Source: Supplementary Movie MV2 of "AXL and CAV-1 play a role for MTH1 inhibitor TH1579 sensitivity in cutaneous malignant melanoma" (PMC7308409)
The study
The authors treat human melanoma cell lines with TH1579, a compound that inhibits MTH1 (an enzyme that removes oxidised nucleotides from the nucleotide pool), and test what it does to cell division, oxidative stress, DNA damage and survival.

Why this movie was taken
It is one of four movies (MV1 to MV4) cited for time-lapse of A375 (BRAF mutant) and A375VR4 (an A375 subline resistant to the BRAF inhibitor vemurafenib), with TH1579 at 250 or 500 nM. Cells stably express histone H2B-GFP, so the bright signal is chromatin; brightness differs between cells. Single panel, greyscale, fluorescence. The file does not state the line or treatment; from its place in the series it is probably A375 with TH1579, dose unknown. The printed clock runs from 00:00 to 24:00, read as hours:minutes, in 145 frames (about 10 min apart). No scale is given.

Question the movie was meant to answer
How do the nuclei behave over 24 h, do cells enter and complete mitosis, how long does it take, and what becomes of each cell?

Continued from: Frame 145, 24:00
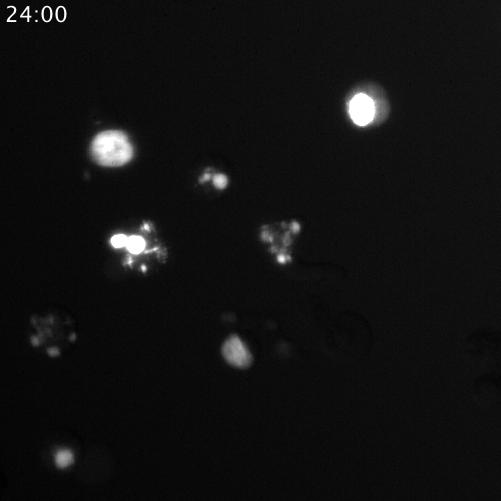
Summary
These probable A375 cells, followed through H2B-GFP chromatin, normally condense their chromosomes, align them on a spindle and separate them once the spindle checkpoint is satisfied. For more than four hours, motile cells kept interphase nuclei. One showed condensed chromosomes by 04:40, and seven others followed between about 09:20 and 14:10. Condensation was often quick, but chromosomes mostly stayed in shifting clumps, and no lasting plate or recognisable anaphase followed. An unsatisfied checkpoint probably kept cyclin B-CDK1 active.

Six cells probably died from arrest. Their chromatin first collapsed or broke up between about 09:50 and 20:50, after roughly 2 h 20 min to 7 h 40 min. Several corpses later became rounded bodies holding diffuse H2B-GFP or clumps. The upper-left cell instead made a plate at 19:50, moved nearly all its chromatin to one side at 20:40, about 6.5 hours after entry, and rebuilt one smooth nucleus from 21:20, probably by slippage. The lower cell made a brief plate-like bar at 19:30, then shrank; it leaned toward death but was unresolved at 24:00.

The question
The movie answers this partly. Entry and prolonged arrest are clear: compare the interphase nuclei at 00:00 with the cell in mitosis at 07:30, four ragged chromatin masses plus corpses across 12:50 and 16:10, and mostly dead cells at 24:00. No recognisable anaphase was seen in eight entering cells, though a brief or incomplete one between frames cannot be excluded. Six probably died, one probably slipped, one is unresolved, and four others left view in interphase. Death and slippage rest on chromatin shape and size alone. In companion movie MV1, whose treatment is not stated but which looks like a control, cells made clear plates and divided: six took about 20 to 50 minutes from visible condensation to separation and one about 1 h 50 min. Without a confirmed control, line or dose, that contrast supports but cannot prove that TH1579 caused the arrest. Nor can it separate MTH1 inhibition from microtubule effects; both are reported for TH1579 [PMC9775511], and the related TH588 prolonged mitosis independently of MTH1 in lung cancer cells [PMC6789014].

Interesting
1. Five cells entered mitosis between about 12:00 and 14:10. Two probable sister pairs are among them, but their members entered 60 to 80 minutes apart, so shared timing across pairs needs another cause: treatment may have delayed and then released them together, or it may be chance with so few. The clustering is clear, its cause very uncertain. Lineage tracking with FUCCI reporters, with and without drug, would test it.

2. Arrested chromosomes briefly formed a ring (06:20) or plate-like bars (15:30, 19:30, 19:50 to 20:00) before losing them. Spindles may partly form but fail to hold chromosomes, although rotation or early collapse could look similar. I am moderately sure that alignment was unstable in the first and lower cells; the upper-left plate may simply have turned before that cell left mitosis with its chromosomes undivided. Live tubulin, centromere and Mad2 imaging, comparing TH1579 with MTH1 knockout and an oxidised-nucleotide rescue, would test it.

3. Diffuse H2B-GFP filled the budded cell's corpse at 16:30, then faded by 17:20. Histone may be freed from chromatin and leak out in secondary necrosis. Redistribution is fairly clear, leakage a guess. Propidium iodide, a caspase reporter, caspase inhibition and extracellular histone assays would test it.

